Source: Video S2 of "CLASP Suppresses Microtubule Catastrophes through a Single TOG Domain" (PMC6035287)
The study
The authors reconstitute microtubule growth in vitro from purified proteins and test how CLASPs and their individual domains affect the behaviour of growing microtubule plus ends, with drugs, a depolymerase or physical obstacles.

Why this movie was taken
It belongs to the experiments in which microtubules grow from surface-attached GMPCPP-stabilised seeds inside 15 µm wide channels, towards rigid SiO2 barriers 1.7 µm high. Earlier work showed that pushing against a barrier can advance the switch from growth to shortening. No cells are present. The mix contains unlabelled tubulin (15 µM), 30 nM GFP-CLASP2α (green) and 20 nM mCherry-EB3 (magenta), a protein that binds growing microtubule ends. Tubulin itself is not fluorescent, so the microtubule is seen through the proteins bound to it. The barrier is not marked in the frames. Single panel, TIRF microscopy at 30 °C, one image every 2 s, printed clock (min:s) from 00:04 to 05:28. Scale bar 3 µm.

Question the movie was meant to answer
What does a growing microtubule end do when it meets a rigid barrier in the presence of CLASP2α and EB3, and where are the two proteins meanwhile?

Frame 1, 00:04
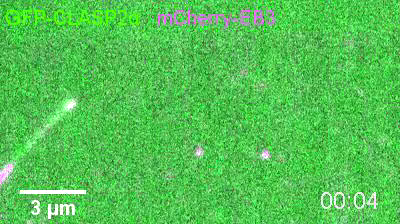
The system is a single dynamic microtubule rebuilt from purified parts. GTP-tubulin adds to its free end and hydrolyses its GTP after incorporation, so a growing end carries a short stabilising cap over an older GDP lattice that is prone to fall apart. EB3 recognises the nucleotide state of this cap, so its accumulation serves as a readout of a growing end. CLASPs are known from other work to suppress catastrophe, the switch to shortening, and to promote rescue, and EBs help concentrate them at the end. A rigid barrier should oppose this growth: slower tubulin addition lets hydrolysis catch up with the cap, which can bring catastrophe forward. The experiment asks whether CLASP2α changes that outcome.

At present the microtubule has a free end that is probably growing, since EB3 and CLASP2α overlap in a compact spot at its tip. Behind the tip, CLASP2α decorates the lattice more weakly and EB3 is sparse, as expected for mostly GDP-tubulin. The segment at the other end that is bright in the mCherry channel, about 4 µm behind the tip, is probably the GMPCPP seed. Its brightness need not be EB3: in closely related assays the seeds carry rhodamine-tubulin (PMC7280784), which would probably show in this channel, and EB3 did not prefer GMPCPP over GDP lattice in one reconstitution (PMC6398475). One frame cannot establish growth, and with the barrier unmarked, contact cannot yet be judged.

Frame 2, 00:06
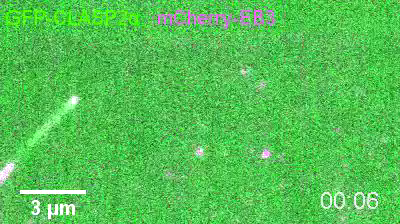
The microtubule is probably still elongating. The EB3- and CLASP2α-rich tip now sits about 0.2 µm farther from the presumed seed, along the same straight axis, while the seed has stayed put. That much in 2 s would be 6–7 µm per minute, faster than I would expect at 15 µM tubulin even with EB3 speeding up growth. Some of the step may therefore be tip wobble or localisation error, and one interval cannot give a rate.

The compact EB3 signal has persisted at the tip, which suggests that the stabilising cap is being renewed as fast as hydrolysis consumes it. CLASP2α remains there with EB3 and still lines the older lattice behind it. The tip shows no stall or bending, so nothing yet suggests that it is pushing on a barrier. The isolated EB3 spots elsewhere are probably protein stuck to the glass, because they have no visible lattice attached.

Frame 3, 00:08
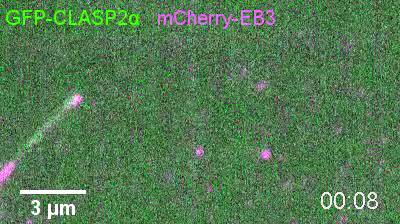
The microtubule is probably still growing, as its EB3-marked tip sits another 0.1–0.15 µm farther out. That step alone is within localisation error, but it is the second in a row in the same direction, which makes elongation more likely than wobble. EB3 stays concentrated at the tip, so the cap is apparently still being replenished, and the straight shaft and advancing end give no sign of a stall against a barrier.

CLASP2α still lines the lattice and remains at the end. Its weaker signal should not be read as unbinding, because the GFP background fell across the whole field at the same time. With less background, EB3 appears to lead slightly, with CLASP2α extending just behind it. That could mean the two prefer different zones of the end, but a small offset between channels would look the same, so it needs to recur. The presumed seed stays bright in the mCherry channel, probably from its own label as much as from EB3, and CLASP2α is much less evident there than on the grown lattice.

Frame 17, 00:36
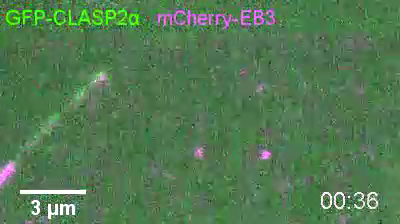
The microtubule is growing, no longer just probably: its EB3-marked end has advanced about 1.5 µm in 28 s without a visible pause or shortening, so the lattice beyond the presumed seed now measures about 5.6 µm. That is roughly 3.3 µm per minute, about half of what the first 2 s step suggested, so wobble or localisation error probably inflated that step. Steady advance means tubulin addition is still outpacing loss, and it argues against barrier contact so far.

EB3 travels with the end as a compact spot, as expected if it rapidly exchanges on a cap that keeps re-forming, while older lattice loses its EB3 sites. It looks dimmer at the last time point, but one noisy frame does not show a shrinking cap. CLASP2α stays at the end and also covers the newly built lattice. EB3 leads it at some moments but overlaps it at others, so separate binding zones remain unproven.

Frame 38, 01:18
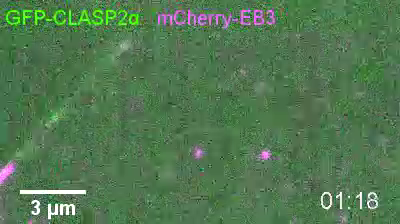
The microtubule has kept growing but is slowing, probably as its end reaches the barrier, and its stabilising cap may be thinning. Through about 01:04 it elongated at roughly 3.3 µm per minute, as before. Over the next 14 s its end advanced only about 0.3 µm, leaving about 7.4 µm of lattice beyond the seed.

EB3 first recovered to a bright spot at the end, so its dimness at 00:36 was transient. It then faded to less than half as growth slowed, as expected if tubulin addition falls and hydrolysis removes EB3 sites faster than they are renewed. First contact is a likely cause, because averaging the frames so far brings out a faint straight step in background fluorescence, probably the barrier edge, that runs close ahead of the end. A spontaneous slowdown would look similar. The end may also have lifted partly out of the thin illuminated layer, since CLASP2α on the distal lattice looks weaker too.

CLASP2α remains detectable at the end. One denser CLASP2α patch on the older lattice, about 2.7 µm from the seed, has not moved, so the microtubule lengthened at its tip rather than sliding. No shortening is visible.

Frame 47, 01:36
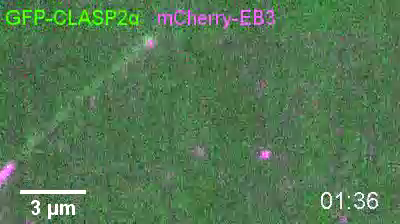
The microtubule has resumed growing, but its end is now deflected sideways, very probably along the barrier. Beyond the seed it has lengthened by about 0.9 µm in 18 s, close to the earlier 3.3 µm per minute. From about 01:24, however, the tip stops following the original axis and moves along an almost constant line, while the shaft behind it swings and bows slightly. This fits an elongating polymer whose tip slips along a rigid edge as its seed-anchored shaft bends. The barrier carries no label, but averaged frames from before the deflection show a faint straight step in background fluorescence near this line. That makes contact likely, though the step is too blurred beside the tip to prove it.

EB3 has gathered again into a compact tip spot, so the cap survived the earlier dimming, which was not the start of catastrophe. CLASP2α lines the shaft up to the tip, mostly trailing EB3, a position consistent with cap support but not proof of it. Its dense lattice patch was still in place at 01:26 and then faded or spread. CLASP2α may be exchanging there, or the swinging shaft may have lifted slightly from the glass.

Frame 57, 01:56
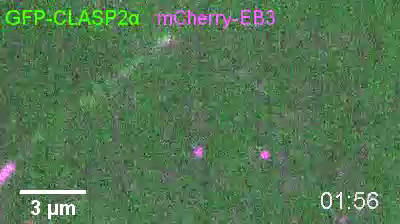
The microtubule is still growing, and its end keeps slipping along what is probably the barrier rather than switching to shortening. The tip has moved about 0.8 µm almost entirely along the line it has followed since about 01:24, while the shaft pivots about the seed and bows slightly. The seed-to-tip distance rose by roughly 0.7 µm in 20 s, about 2.2 µm per minute compared with 3.3 before. Growth has probably slowed under load, though a bowed shaft hides some of the added length.

EB3 flickers at the tip, nearly vanishing around 01:42, returning by 01:50 and dimming again. The cap may be repeatedly thinning and recovering, but noise and vertical tip movement could do the same. CLASP2α remains at the end even when EB3 is weak, consistent with a protective role without proving it. CLASP2α now shows better on the distal shaft than near the seed; the proximal shaft may have arched away from the glass, since CLASP2α loss alone would look the same.

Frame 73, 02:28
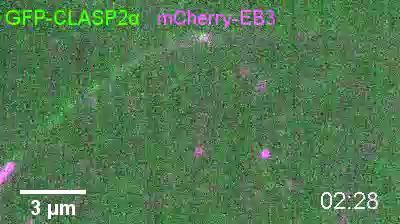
The microtubule keeps growing as its shaft bends into a clear arc, so the end is evidently being guided along a barrier it cannot cross. The tip has slid another 1.7 µm along the same line, fairly evenly over 32 s. The distal shaft now runs almost parallel to that line, while the proximal shaft still leaves the seed steeply. This curvature makes free pivoting unlikely: the tip is probably deflected by the edge as the seed holds the other end.

Measured along the arc, the lattice beyond the seed is about 10.5 µm, having grown at roughly 3 µm per minute. The slowdown inferred at 01:56 was therefore at most temporary; once a tip can slip, it probably meets little opposing load.

EB3 fluctuates but persists at the tip with CLASP2α, indicating a renewed cap and no catastrophe. CLASP2α reappeared on the proximal shaft, favouring earlier vertical movement over lasting loss.

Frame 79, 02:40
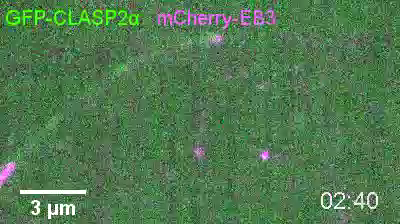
The microtubule keeps elongating with its tip still guided along the presumed barrier, and there is no switch to shortening. Over 12 s the EB3-marked end slid another 0.6 µm or so along the same line, in small uneven steps that are hard to separate from localisation error. That is about 2.8 µm per minute, close to the earlier growth rate, and the shaft keeps its arc without buckling. This supports the idea that a slipping tip carries little compressive load, so tubulin can keep adding and renewing the cap.

EB3 dims and recovers but never leaves the tip. CLASP2α overlaps it at first; by the end the spot is mostly EB3, with CLASP2α faint just behind. One dim frame cannot show that CLASP2α has left.

On the shaft, CLASP2α looks patchy in any single frame, but averaged over the interval its brighter stretches fall at fixed distances from the seed, about 2.6, 4.6 and 6.2 µm. The first is where the dense patch lay before the tip was deflected. These could be favoured lattice sites that CLASP2α keeps returning to, or stretches that simply lie closer to the glass.

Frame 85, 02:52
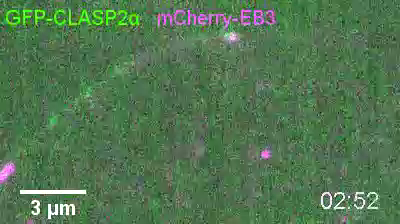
The microtubule is still elongating along the presumed barrier, and its end has now regained a clear overlap of EB3 and CLASP2α. The tip slid about 0.7 µm along the same line in 12 s, close to the 3.3 µm per minute seen before deflection, and the lattice beyond the seed now measures roughly 11.8 µm along its arc. Tubulin addition therefore appears little hindered by this glancing contact.

EB3 stayed at the tip throughout, spreading briefly around 02:46 before becoming compact again. CLASP2α was weak there at 02:48 but strong at 02:50 and 02:52, so its faintness at 02:40 was not lasting loss. CLASP2α probably exchanges at the end while the cap is renewed, although vertical tip movement and noise could contribute to the flicker. The recovered overlap again argues against fixed, separate binding zones.

CLASP2α outlined most of the shaft at 02:42 and looks patchier now, but the shaft keeps its arc and shows no shortening.

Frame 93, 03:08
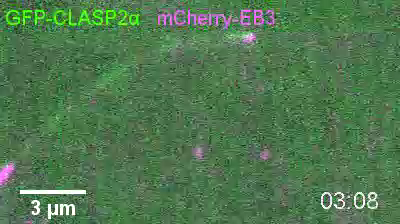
The microtubule is still adding tubulin at its deflected end, with no catastrophe after well over a minute and a half of presumed barrier contact. The tip slid another 0.8 µm along the same line in 16 s, about 3 µm per minute, leaving roughly 12.6 µm of lattice beyond the seed. EB3 remains compact at the end, so cap renewal still keeps pace with hydrolysis.

CLASP2α overlaps EB3 at 02:54, but at 03:02 and 03:08 it forms a streak up to about half a micrometre long behind the EB3 spot. CLASP2α may therefore favour a zone just behind the outermost end, where it could stabilise the cap. The smaller offsets say less: CLASP2α also sits slightly to one side of EB3, where no binding preference should put it, so the two channels are probably misaligned by about 0.1 µm, and the average trailing distance is no larger than that. Only the longer streaks go beyond it, and noise still limits that reading.

CLASP2α traces much of the arc again at 03:06, so the shaft remains continuous and bent, and the patchiness at 02:52 was not lattice loss.

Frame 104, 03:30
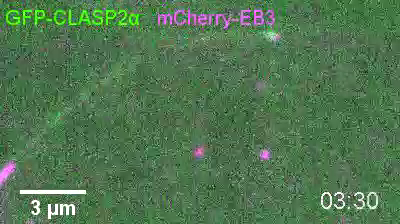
The microtubule is still growing along the presumed barrier, and its cap apparently survives another weak spell. The tip slid about 1.1 µm along the same line in 22 s, close to 3 µm per minute, leaving roughly 13.7 µm of lattice beyond the seed and no sign of shortening after about two minutes of inferred contact.

EB3 and CLASP2α both dimmed at the end around 03:20, yet the tip kept advancing without a pause, unlike the slowdown at 01:18. The dimming therefore need not mean a failing cap; the tip may have lifted briefly, or binding may have fluctuated. CLASP2α overlaps EB3 again by 03:26, then at 03:30 forms a strong spot just behind a smaller EB3 spot, repeating the trailing offset.

On the arc, a CLASP2α-rich spot just under 3 µm from the seed recurs in several frames. It lies where the dense patch sat before the tip was deflected, so one stretch of lattice has kept attracting CLASP2α, or staying visible, for over two minutes. It could be a favoured lattice site, or simply where the shaft lies closest to the glass; the shaft hardly moves sideways there, so the two cannot be told apart.

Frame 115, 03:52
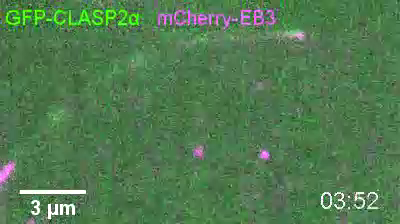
The microtubule is still growing along the presumed barrier, with no catastrophe after nearly two and a half minutes of inferred contact. Its EB3-marked tip slid about 1.1 µm along the same line in 22 s, again close to 3 µm per minute, leaving roughly 14.8 µm of lattice beyond the seed. Several micrometres of distal shaft now lie nearly parallel to the barrier, so growth is directed mostly along it rather than into it, which would keep the opposing load small.

The two proteins vary independently at the end. Both are weak at 03:40, EB3 dominates at 03:44, a strong CLASP2α streak appears at 03:48, and by 03:52 EB3 leads with CLASP2α trailing. Growth continues throughout, so cap renewal apparently does not require steady high occupancy by either, though noise exaggerates the swings.

The CLASP2α spot about 3 µm from the seed vanishes and returns in place, which still fits either a favoured lattice site or the shaft dipping toward the glass.

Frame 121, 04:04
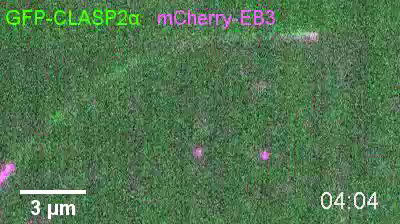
The microtubule is still growing along the presumed barrier at an undiminished rate, and its EB3-decorated end zone has lengthened. The tip slid about 0.65 µm along the same line in 12 s, a little over 3 µm per minute, leaving roughly 15.4 µm of lattice beyond the seed with no shortening.

EB3 and CLASP2α both stay at the end throughout. CLASP2α trails EB3 slightly at 03:56–03:58 and overlaps it at 04:00. By 04:02 EB3 stretches back along the shaft, and at 04:04 the two proteins share a streak over 1 µm long. A longer EB3 zone could mean that more of the new lattice still holds its cap state, the opposite of a failing cap. However, growth has not clearly sped up, so the distal shaft may simply lie flatter on the glass, or noise may blur the end.

The CLASP2α spot about 3 µm from the seed returns at the same place, without separating a favoured site from a dip toward the glass.

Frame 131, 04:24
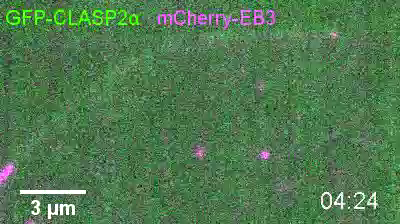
The microtubule is still growing along the presumed barrier, but its EB3-marked end zone has shrunk again after the brief lengthening at 04:04. The tip slid about 0.9 µm along the same line in 20 s, close to the usual 3 µm per minute, leaving roughly 16.3 µm of lattice beyond the seed. After three minutes of inferred contact, there is still no catastrophe.

The long streak resolved by 04:10 into a compact EB3 spot with faint CLASP2α behind it. Because growth barely changed meanwhile, the streak probably reflected a momentary binding fluctuation or flatter contact with the glass more than a lastingly longer cap. EB3 was smeared at 04:20 and is only a small spot at 04:24, with little CLASP2α. The cap may be thinning, but earlier weak spells recovered, and the tip has not paused.

CLASP2α faintly traced the arc at 04:18, so its near-disappearance from the proximal shaft now need not mean lattice loss.

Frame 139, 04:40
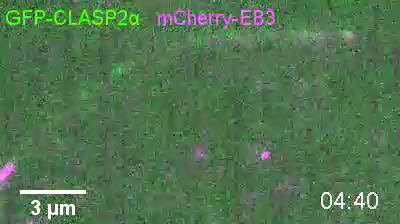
The microtubule is still elongating along the presumed barrier, perhaps a little more slowly, and its end has become relatively richer in CLASP2α. The tip slid about 0.65 µm along the same line in 16 s, roughly 2.5 µm per minute, leaving about 17 µm of lattice beyond the seed. The slowest stretch, around 04:30–04:38, is too short to establish a lasting slowdown.

EB3 rebounded at 04:26–04:30, so the small spot at 04:24 was not a failing cap. It then weakened while CLASP2α stayed at the end, dominating by 04:38, and some EB3 returned by 04:40. The cap may have thinned with slower growth while CLASP2α helped it persist, but this is a guess, as noise and tip height also affect both signals.

CLASP2α traced the arc at 04:30, confirming that the lattice remained continuous. A CLASP2α spot at the bend, about 6.4 µm from the seed, is clear from 04:34. It is distinct from the one just under 3 µm, but not new: CLASP2α has been brighter at about this place for much of the time since the shaft bent.

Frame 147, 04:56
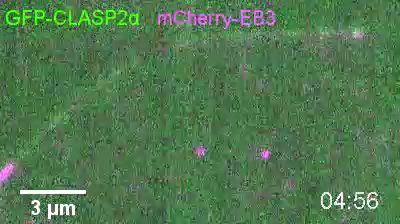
The microtubule apparently hesitated and then resumed growing along the presumed barrier, without switching to shortening. From 04:40 to about 04:50 its end barely advanced, so the slowdown suspected in the last note now looks more real. By 04:56 the end had moved about 0.4 µm along the same line, nearly all of it late, averaging about 1.5 µm per minute. Roughly 17.4 µm of lattice lies beyond the seed.

EB3 and CLASP2α were weak or smeared at the end during the hesitation, then formed a compact bright spot by 04:54, and at 04:56 EB3 again leads with CLASP2α behind. Probably the cap thinned as tubulin addition slowed, then rebuilt. CLASP2α may have prevented catastrophe, but the movie cannot show that. Brief extra drag at the barrier or a spontaneous pause could have caused the slowdown, while a dim, poorly located tip could exaggerate it.

CLASP2α traces the arc at 04:56, so the older lattice remains intact. Its spot at the bend spread and faded, though the averaged signal still peaks there, so occupancy or height above the glass fluctuates at a place CLASP2α has favoured before.

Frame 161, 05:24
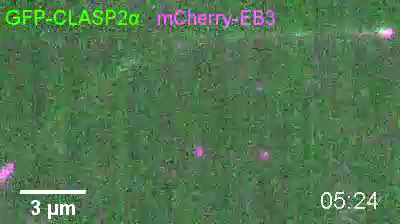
The microtubule crept on after its hesitation and then sped up along the presumed barrier, so the near-stall at 04:40–04:50 did not lead to catastrophe. Its tip slid about 1.4 µm along the same line in 28 s, leaving roughly 19 µm of lattice beyond the seed. The advance was uneven: roughly 1.5–2 µm per minute until about 05:10, then about 4 µm per minute, faster than its usual 3.

EB3 was bright at the end at 05:00 and weak at 05:06 in a heavily compressed frame, but from about 05:12 it stayed compact and about as bright as at any time since the start. This sustained EB3 signal accompanies the faster advance, as expected if rapid tubulin addition again renews the cap ahead of hydrolysis. CLASP2α overlaps EB3 around 05:14 and forms a strong spot just behind it at 05:24, repeating the trailing offset.

CLASP2α faintly traced the arc at 05:06, so the bent lattice remains continuous. After four minutes of inferred contact, growth persists by deflection; without a CLASP-free comparison, this movie cannot separate CLASP2α's protection from the low load of glancing contact.

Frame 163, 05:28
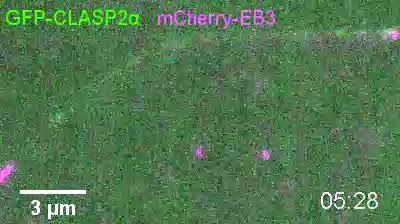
The microtubule is still growing, and fast, when the recording ends, with its tip guided along the presumed barrier and no sustained shortening seen at any point. The EB3-marked end slid about another 0.3 µm along the same line in 4 s. Two steps cannot fix a rate, but together with the preceding seconds they continue an advance of more than 4 µm per minute, quicker than the usual 3, and leave roughly 19 µm of lattice beyond the seed. EB3 remains compact at the tip, so the cap is apparently still being renewed. Its smaller spot now says little, because the end has reached the edge of the recorded area.

CLASP2α again trails EB3 in a short streak, consistent with a preference for the zone just behind the outermost end. It traced the whole arc at 05:26, so the bent lattice is intact, and its spot just under 3 µm from the seed has returned.

The end therefore met the presumed barrier by deflecting and growing on for about four minutes, with both proteins repeatedly present there. How much of that persistence is due to CLASP2α needs the CLASP-free comparison.

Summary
The system is one microtubule growing from a presumed stabilised seed. Tubulin addition renews a stabilising cap at the free end. EB3 marks this cap, while CLASP2α accumulates at the end and binds the older lattice more weakly. From 00:04 to about 01:04 the microtubule elongated nearly straight at roughly 3.3 µm per minute. Growth slowed and EB3 dimmed around 01:04–01:18, probably at first barrier contact, then both recovered. From about 01:24 the tip left its original axis and slid along a constant line. A faint straight step in background fluorescence, present before the tip arrived, runs along this line and is probably the barrier edge. By 02:28 the shaft, still held at its seed, had bent into an arc, and the distal part later lay nearly parallel to that line. Growth mostly stayed near 3 µm per minute. It slowed from about 04:30, almost stalled at 04:40–04:50, crept on until about 05:10, and then ran at more than 4 µm per minute with bright EB3 at the tip. At 05:28 about 19 µm of lattice lay beyond the seed, up from about 4 µm. No catastrophe was seen. Slipping probably kept the opposing load low, letting cap renewal outpace hydrolysis.

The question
The end meets what is very probably the barrier, deflects and keeps growing along it for about four minutes instead of shortening. EB3 stays at or returns to the tip as a compact spot. CLASP2α overlaps it or trails just behind, and also decorates the bent shaft intermittently. The frames at 01:36 (deflection beginning), 02:52 (overlap), 04:24 (weak tip signals, growth continuing) and 05:28 (EB3 leading, CLASP2α trailing) show this. The movie answers the descriptive question for one microtubule. It cannot show that CLASP2α prevents catastrophe. A companion recording labelled only for tubulin also shows a microtubule sliding along a barrier for minutes, so glancing contact may itself be permissive. In another, labelled for tubulin and EB3, short growth bursts toward a nearby barrier end repeatedly with loss of EB3. Contact geometry and CLASP2α therefore need to be varied separately.

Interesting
First, CLASP2α often trails EB3, as at 03:30 and 05:28. It may prefer a zone just behind the outermost cap. The average trailing distance is only about 0.1 µm, no larger than the apparent misalignment between channels, so only the longer streaks support a real offset; confidence is low to moderate. Registered, simultaneous two-colour imaging with averaged tip profiles and swapped fluorophores would test it.

Second, the end survived weak EB3 spells around 01:18 and 04:40–04:50, when growth also slowed, and EB3 was bright during the fast growth after 05:10. Across the movie, tip EB3 tends to rise and fall with growth rate, while CLASP2α shows no clear relation to it. CLASP2α might help a thinned cap recover, but noise or tip height could mimic thinning; confidence is low. One could compare EB3 intensity and catastrophe after slowdowns with and without CLASP2α, using labelled tubulin to locate the tip independently.

Third, a CLASP2α spot stays about 2.7 µm from the seed. It is prominent before deflection, weakest around 01:38–02:28, and still present at 05:28; another recurs near 6.4 µm. I am confident in the fixed place of the first, less in its cause. CLASP2α recognises and helps repair damaged lattice in other work (PMC7280784), so it could mark a defect. It could also be a dip toward the glass, especially as the EB3 channel is often slightly brighter there too. Labelled tubulin with height-sensitive imaging, then a pulse of differently labelled tubulin to reveal local incorporation, could distinguish these.

